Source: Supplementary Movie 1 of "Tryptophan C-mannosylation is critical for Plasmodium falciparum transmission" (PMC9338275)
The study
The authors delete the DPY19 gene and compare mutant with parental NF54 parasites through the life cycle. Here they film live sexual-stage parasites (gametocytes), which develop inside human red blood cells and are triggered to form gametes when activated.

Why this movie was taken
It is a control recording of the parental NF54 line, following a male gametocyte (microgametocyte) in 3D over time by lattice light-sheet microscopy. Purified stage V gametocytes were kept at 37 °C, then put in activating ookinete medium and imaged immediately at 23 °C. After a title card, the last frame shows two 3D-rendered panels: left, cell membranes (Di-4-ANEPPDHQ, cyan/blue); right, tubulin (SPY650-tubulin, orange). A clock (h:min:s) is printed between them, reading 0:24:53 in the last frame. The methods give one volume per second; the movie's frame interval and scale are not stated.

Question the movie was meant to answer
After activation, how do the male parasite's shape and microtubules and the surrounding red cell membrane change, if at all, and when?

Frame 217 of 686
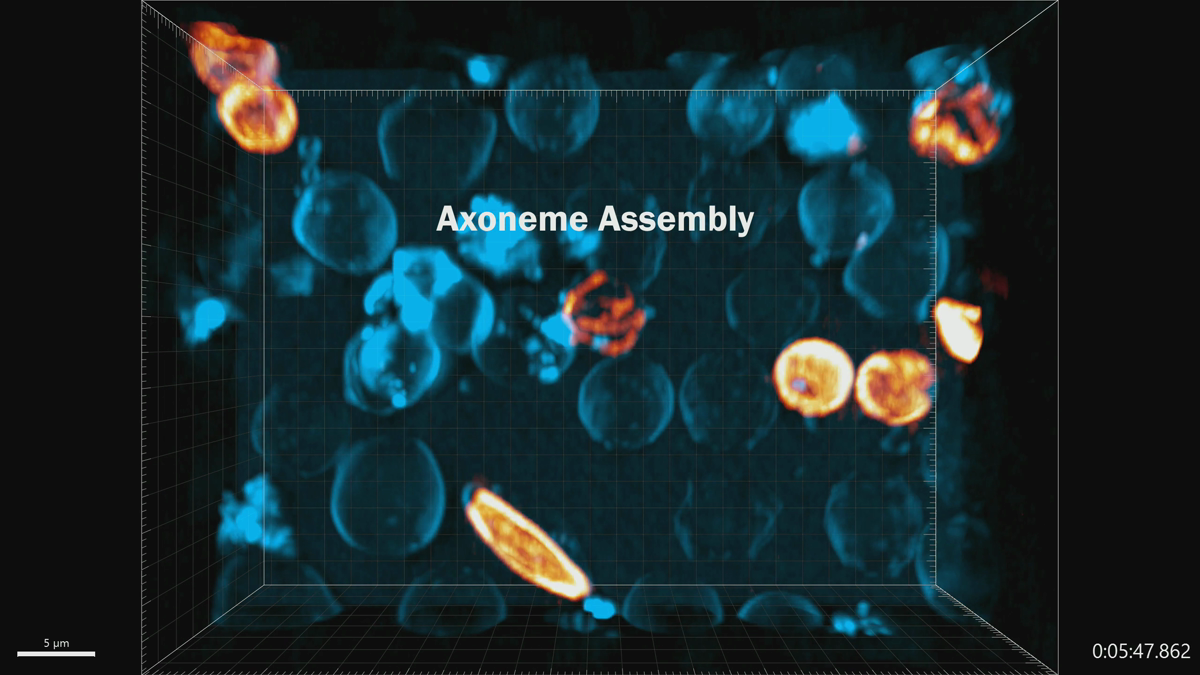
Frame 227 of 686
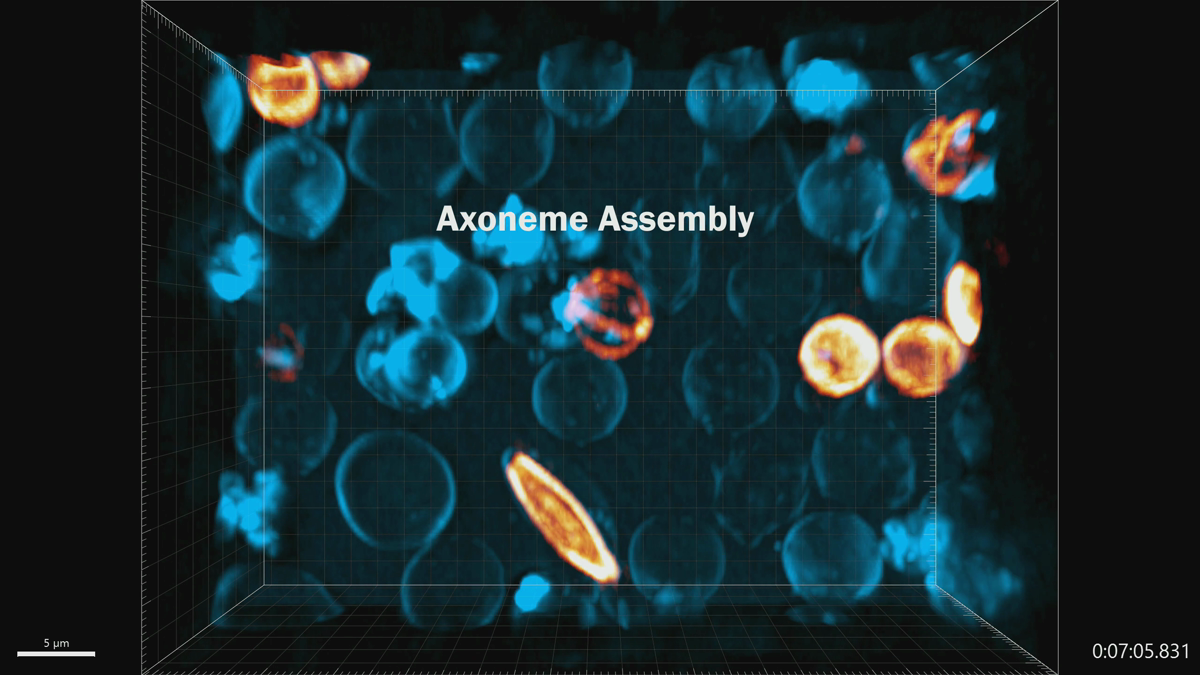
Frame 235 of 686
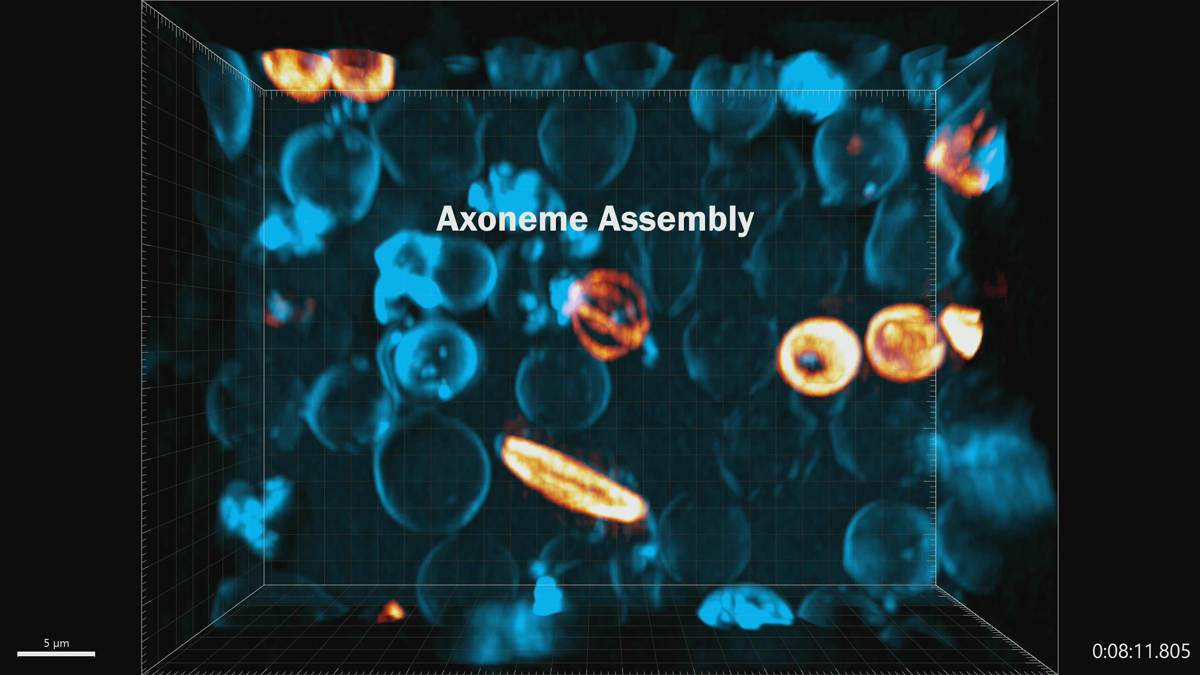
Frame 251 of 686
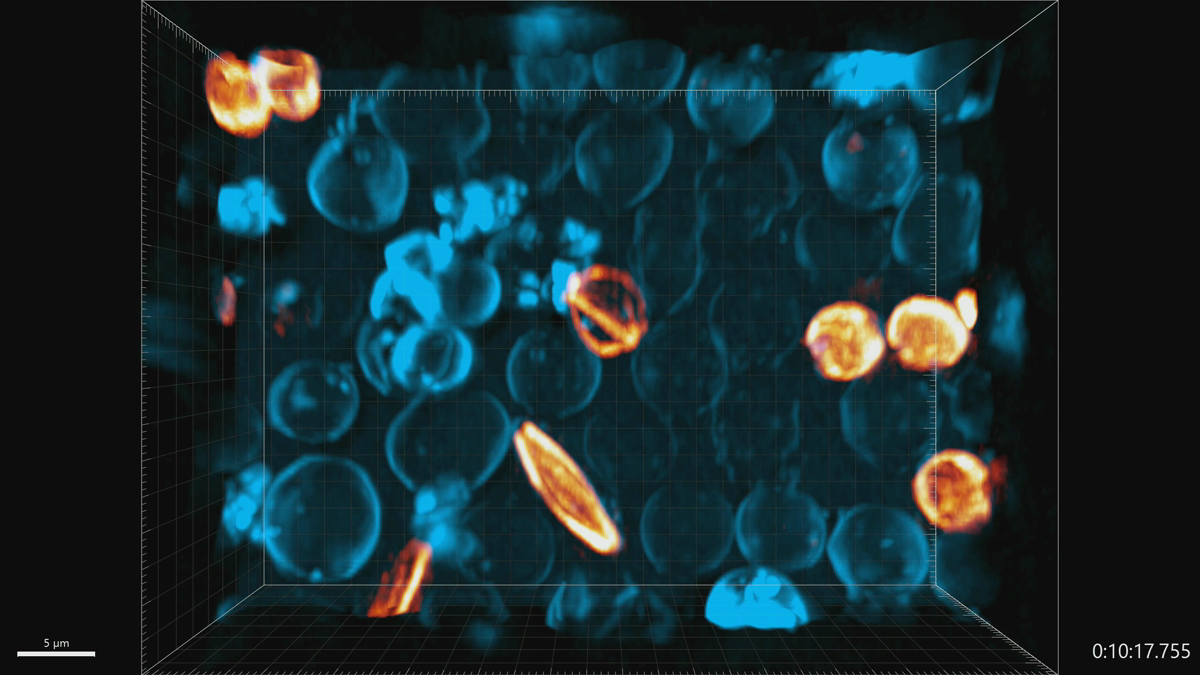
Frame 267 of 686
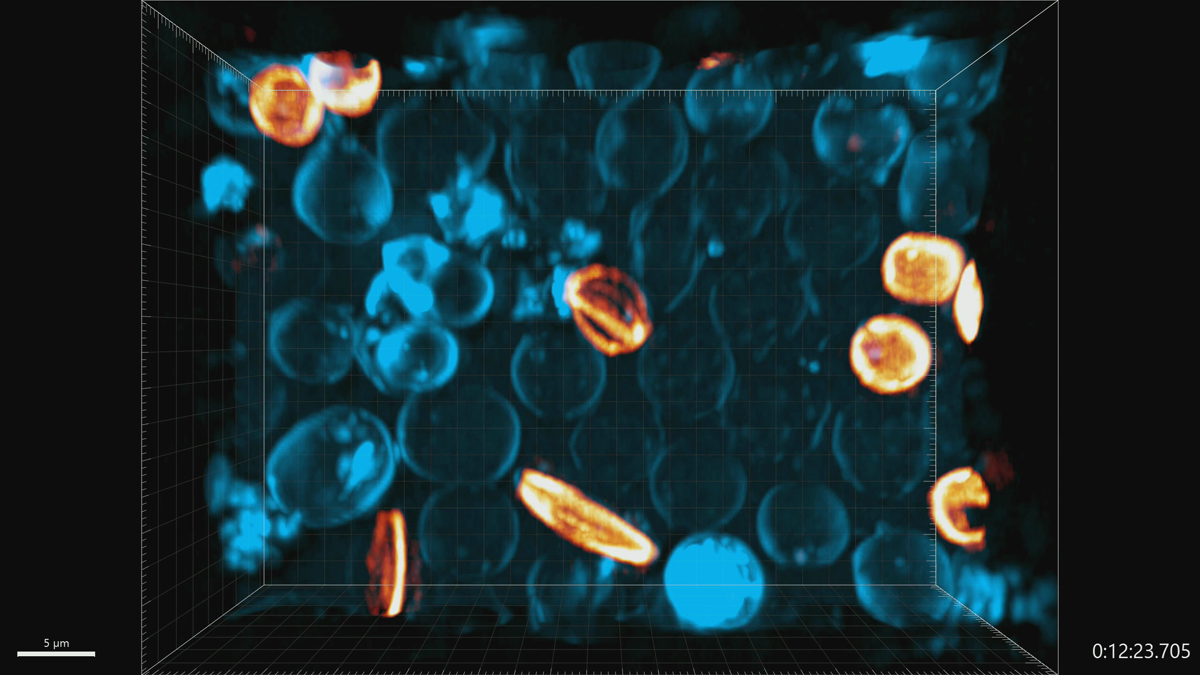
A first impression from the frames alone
Axonemes gather at two opposite poles minutes before flagella leave through both. Seen: SPY650-tubulin arcs become pole-to-pole hoops by about 7 min. Strands leave the clump-side pole from about 14:42 and both poles by 15:23. Known: axonemes are described as leaving basal body first, and in the rodent parasite they coil in both directions. Inference: the exit axis is set more than seven minutes early, and this male builds axonemes with opposite orientations, with basal bodies segregated to both poles. Alternatively, stiff hoops simply buckle out wherever they meet.

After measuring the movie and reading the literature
Malaria sperm tails exit where they earlier converged
In one of four filmed human-malaria males that released tails, the internal tail filaments gathered into a cage with two opposite ends by about seven minutes on the movie clock and the tails left near those same two ends about eight minutes later; nothing in the movie shows what sits at those ends.

What is missing comes first. Nothing in these movies labels basal bodies or DNA, single axonemes cannot be traced in renderings, and only four exflagellating males can be seen. The reader's mechanism, basal bodies at both poles and an exit axis set early, therefore cannot be tested here.

The observation itself holds for the male in Movie 1. After activation a male builds eight axonemes inside its body and then expels them as flagellated gametes. At 5:00 the tubulin shell has no opposed foci. By about 7:00 two foci face each other at roughly 160 and 340 degrees, settling near 150 and 310-320. The tubulin-only panel agrees, so the clump-side focus is not membrane bleed. Flagella leave the clump side at about 14:42 and both ends by 15:12-15:23, near 140 and 325 degrees.

Several measurements weaken the stronger reading. The projected axis drifted about 27 degrees. Some later strands cross well off it. A random line would fall within 25 degrees of the axis 28% of the time (arithmetic). The pattern is clear in 1 of 4 males. It is partial in the Movie 4 mutant, whose bundle turned into a face-on ring before four strands left one side and one the other. The Movie 2 male rolls and cannot be followed. The Movie 3 bystander had opposed peaks even stronger than Movie 1's, then became a ring and exited mostly beside its membrane clump.

The likeliest cause, by inference, is the geometry already described: basal-body tetrads separate to opposite sides early, nuclear poles are opposite in 5 of 12 P. berghei cells, 3+1 in three and one-sided in four, axonemes coil in opposing directions, and gametes leave basal body first. The mechanical rival is close behind: axonemes longer than half the cell's circumference must turn at two ends, and the stretching from about 6.9 to 9.5 um just before exit would push them out there. Attachment to the clump may hold the axis still.

Fig. 4a prints this male with flagella on both sides, without comment in the passages read; Supplementary Fig. 7c was not viewed. The nearest study, PMC8853644, filmed early and late stages in different cells and exflagellation in 2D. What remains new is one continuous recording in which the early cage ends become exit sites: a good example of known geometry, not a rule.

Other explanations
1. Mechanical: long axonemes bend into hoops that turn at two ends, then straighten and push out there, wherever the basal bodies are. FOR: the bundle stretched from about 6.9 to 9.5 um and narrowed just before exit; published mean axoneme length 13.6 um (P. berghei) exceeds half the circumference of a roughly 6 um cell (about 9-10 um, arithmetic). AGAINST: foci were present before the stretching. About 35% as sole cause; compatible with the best explanation as a contributor.
2. Adhesion: the left pole touches the bright membrane clump, which may hold one end and stop the cell turning. FOR: contact throughout; the Movie 3 bystander exits mainly on its clump side. AGAINST: does not explain the free far pole. About 12% as main cause.
3. Rendering or membrane bleed: rejected by the tubulin-only panel, <3%.

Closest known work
Nearest: PMC8853644 (opened): live P. falciparum; basal-body tetrads at both spindle ends, axonemes coiling round the body, axoneme tip aligning at the cell periphery before emerging, and egress from the red cell directed by one spindle pole. Differs: early and late stages filmed in different cells, exflagellation in 2D. 
PMC10719364 (opened): P. berghei volume EM; axonemes coil in opposing directions; poles opposite (5 of 12), one side (4), 3+1 (3). Same geometry, fixed cells, exit sites not linked in the parts read. 
PMC8789139 (opened): basal bodies segregate 2x4, 4x2, 8x1; gametes leave basal body first. 
PMC9098390 (opened): SAS4 tetrads move to opposite sides within 3 min, P. berghei. 
PMC6696982 (opened): kinesin-8B foci separate, fibres form a basket by 6-10 min. 
PMC12092005, PMC4441282: seen in search, not opened. 
What is left as new: only the continuous view, in one cell, of cage ends and later exit sites.

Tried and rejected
PCA elongation and end-versus-middle width alone were not decisive because a round shell also narrows at its ends, so rim brightness was used. Membrane bleed was rejected in the tubulin-only panel. Rim amplitude is not a clean predictor: the Movie 3 bystander scored higher early (0.24-0.26) than the Movie 1 male (about 0.2) yet became a ring with mostly one-sided exit, and weak peaks remain in rings. Circle crossings under-count overlapping strands and were used for direction only. Movie 2 exit axis was not measured because the cell rolls; Movie 3 exit angles were judged by eye.

